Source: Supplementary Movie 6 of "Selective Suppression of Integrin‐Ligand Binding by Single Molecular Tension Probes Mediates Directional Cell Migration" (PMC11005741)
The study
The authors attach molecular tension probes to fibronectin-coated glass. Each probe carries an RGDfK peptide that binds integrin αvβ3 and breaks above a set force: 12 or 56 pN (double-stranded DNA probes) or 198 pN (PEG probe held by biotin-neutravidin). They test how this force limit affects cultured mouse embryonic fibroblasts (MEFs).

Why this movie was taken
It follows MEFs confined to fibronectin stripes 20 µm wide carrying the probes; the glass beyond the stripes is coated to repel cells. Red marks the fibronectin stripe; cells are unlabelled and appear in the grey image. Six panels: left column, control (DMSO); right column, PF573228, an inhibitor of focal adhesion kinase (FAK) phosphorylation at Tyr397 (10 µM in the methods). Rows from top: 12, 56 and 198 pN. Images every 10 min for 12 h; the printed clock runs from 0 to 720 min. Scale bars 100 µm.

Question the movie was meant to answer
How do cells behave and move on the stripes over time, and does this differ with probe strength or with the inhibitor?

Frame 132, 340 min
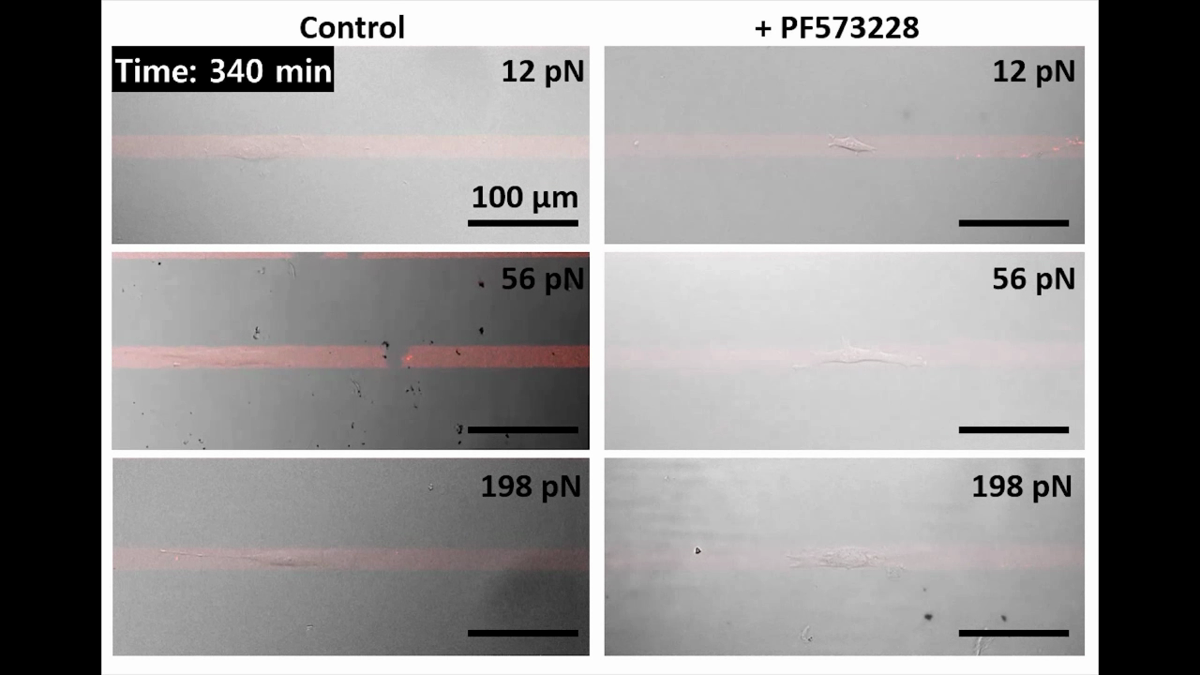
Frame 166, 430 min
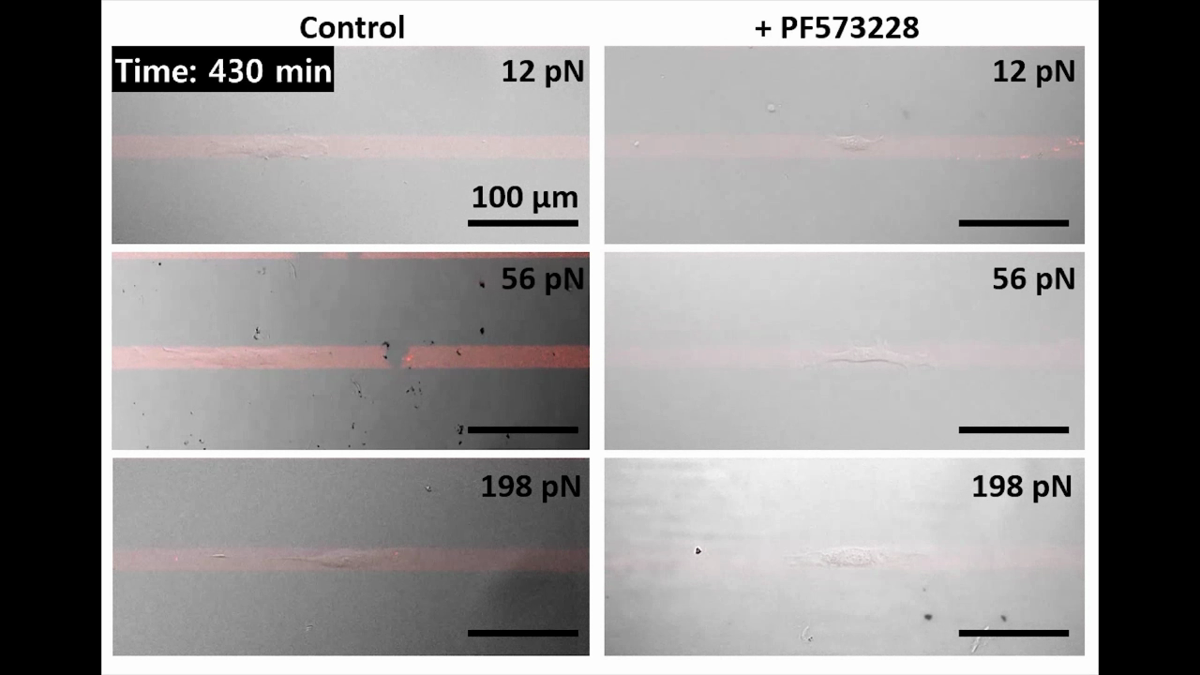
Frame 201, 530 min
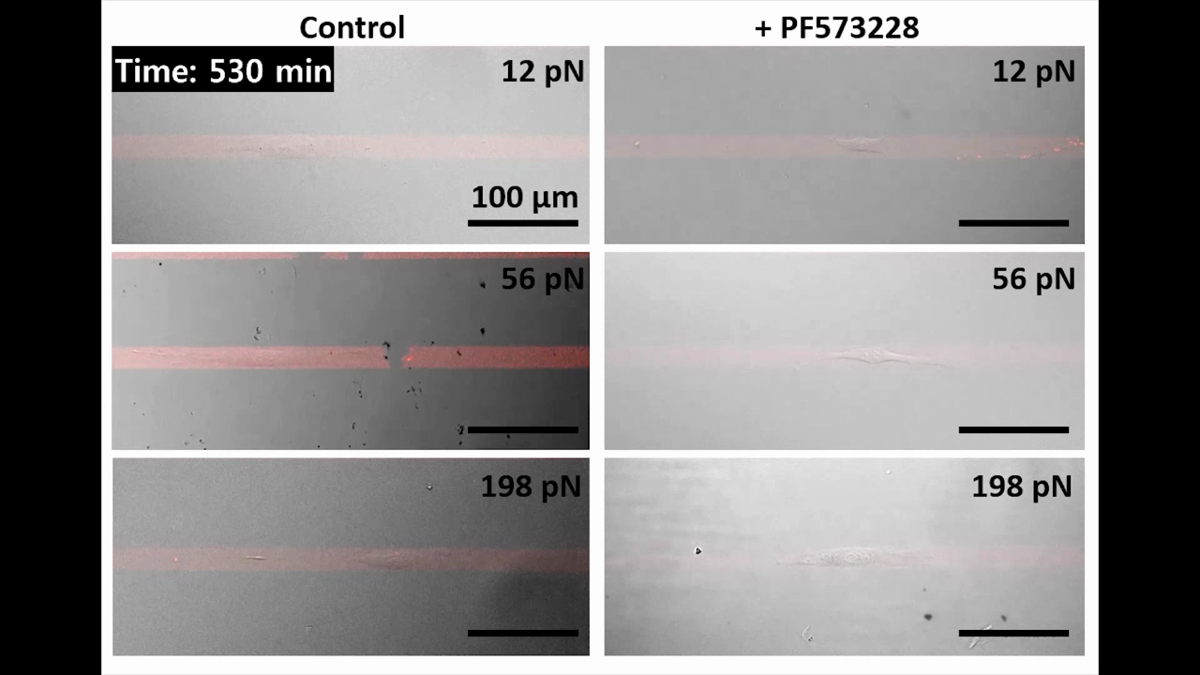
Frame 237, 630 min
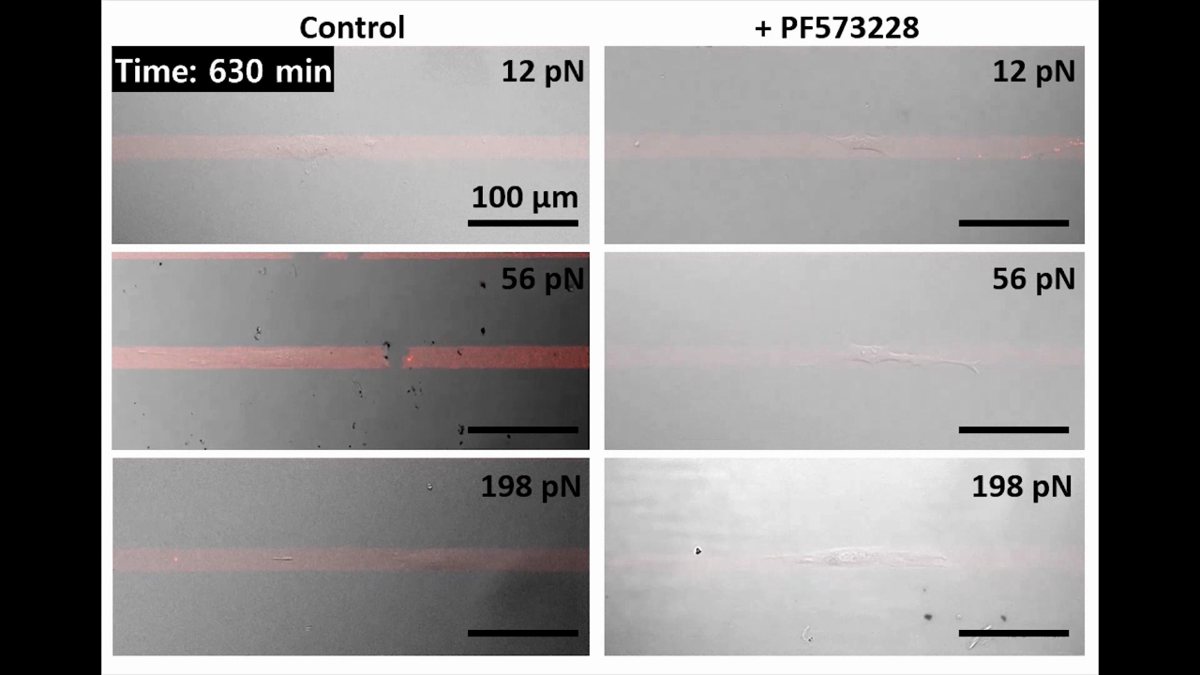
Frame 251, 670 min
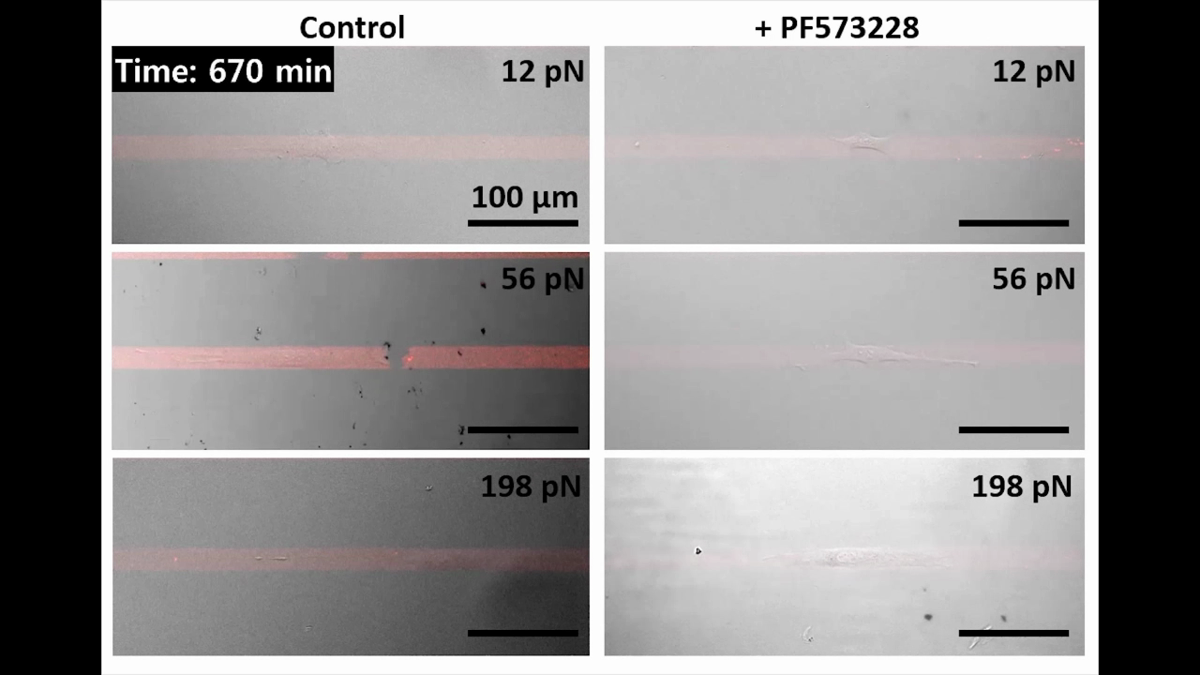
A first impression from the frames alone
A piece of the rear appears to separate and then follow the cell's path for hours, keeping its shape. The long tail thins into beads and leaves a rod about 15-20 µm long. The rod moves forward along the stripe by tens of µm while the parent outruns it and the gap widens with no visible thread. Retraction-fibre remnants usually stay put or collapse; this one travels at nearly constant length. It could be an anucleate fragment that kept the cell's polarity, or a rear still towed by an unresolved tether. The widening gap argues against a stiff tether but not against one that pays out. If strong bonds hold the rear until it is pinched off, bond strength would affect cell integrity as well as speed.

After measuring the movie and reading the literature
A shed cell tail travels, then turns back
In one mouse fibroblast filmed on a stripe with the strongest bonds, the long tail broke up and left a rod about 15 µm long that travelled about 92 µm along the stripe behind the cell over four hours, then went back the other way while the cell moved on.

What cannot be tested comes first: the movie has no nuclear, membrane or actin label, so it cannot show that the piece is cut off, lacks a nucleus or drives itself. All that follows rests on 1 rod from 1 cell, in 1 of 6 panels.

The cell on the 198 pN stripe draws out a long tail as it moves right. Between frames 126 and 143 the tail thins into beads and visibly breaks; by frame 147 the beads form one rod. The kymograph leads back to the tail, so the rod is not old debris. Debris shows no sideways drift, and the rod moves away from a fixed speck.

The rod covers 92 µm in about 250 min, its ends moving at 0.37 and 0.34 µm/min against 0.43 for the cell, with a length of 14.6 +/- 2.5 µm. This confirms the first reader's main observation. The widening gap is not confirmed for this period: it goes only from 119 to 131 µm between frames 158 and 230.

From frame 233 the rod goes backward by 22-25 µm over about 90 min while the cell moves on and the gap reaches about 177 µm. The first reader missed this. A cell moving right cannot tow a rod left, so towing by the parent cannot explain the whole path.

Several measurements speak against full self-propulsion. The steady gap and similar speed fit a tether. A weak line lies ahead of the rod until frame 165. From frame 183 none is found; a line of 6 grey levels would have been, one of 3 only marginally later on. The rod's brightness does not switch ends on reversal, and a lag test of its two ends is uninformative. The backward end moves first, which fits crawling but also a pull by fibres behind; none stands out there, without a sensitivity test.

I put a self-moving piece, for at least part of the path, at about 60%, and a self-driven outward trip at somewhat under half.

No second rod travelling tens of µm was found. The 56 pN control has rear rods, one of which shifts forward and back slightly by eye, so nothing ties the event to 198 pN. Movie 7 shows beaded tails only.

The paper does not mention the rod; Figure 5A outlines only the main cell at 12 h. That cells without nuclei move in 1D and 2D is known, as are cells that tear into moving pieces. What remains new is one tail piece of an untreated fibroblast that travels and turns back. Faster imaging with membrane and nuclear labels would decide.

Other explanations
1. Towed by a thread too thin to resolve until about 620 min, then released, moving back by its own activity or by pull of fibres behind (about 35%). For: steady gap, similar speed, weak early line, rod stretched from the rear on reversal. Against: no line seen at f183-f230 where 6 grey levels would be found; step moves of rod and cell uncorrelated (r=-0.21, n=20; weak because the cell centre is noisy); the backward motion lasts about 90 min, slow for elastic recoil (inference).
2. The rod is the living end of a still continuous, ultrathin cell extension (included in 1): not excluded.
3. A second small nucleated cell (about 2%): the rod condenses from the parent's tail and is only a few pixels wide; no nuclear label.
4. Debris or a microbe (about 2%): traced to the tail.
5. Drift or repeated frames: excluded by fixed debris and speck; repeated display frames were merged.

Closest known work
Nearest opened: PMC7500557 (passages): REF52 fibroblasts and HT1080 cells enucleated in bulk; cites work that cells without a nucleus still polarise and migrate in 1D and 2D. Same: fibroblast cytoplasm can move without a nucleus. Differs: forced enucleation of whole cell bodies; here an untreated cell leaves a thin tail piece.
PMC2645504 (passages): cytofission, where pulling edges tear cells into pieces, and moving keratocyte fragments. Differs: Dictyostelium and keratocytes, model.
PMC11062138 (passages): 1D mesenchymal migration, cells that change direction and protrude at both ends. Differs: no shed pieces in the passages read.
PMC5206284 (not opened, abstract): lamellipodial fragments that are still or moving; theory.
PMC11473597 (not opened, abstract): migrasomes on retraction fibres; vesicles, not travelling rods.
Left as new: one spontaneous tail piece that travels and reverses on a 1D stripe. Searches covered only open titles and abstracts and missed the older fragment literature.

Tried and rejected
Widening gap as evidence against towing: rejected, the gap is nearly steady to about f230. Backward end first as proof of crawling: withdrawn, a pull from behind would do the same. Link with bond strength: not testable with one cell per panel, and the 56 pN control also has rear rods. Brightness asymmetry as a polarity mark: no consistent flip. Lag correlation of the two ends: 0.20, uninformative. First kymograph of the other panels used wrong rows, redone. Search for fibroblast fragments after myosin loss returned nothing relevant. First script failed to import a module.

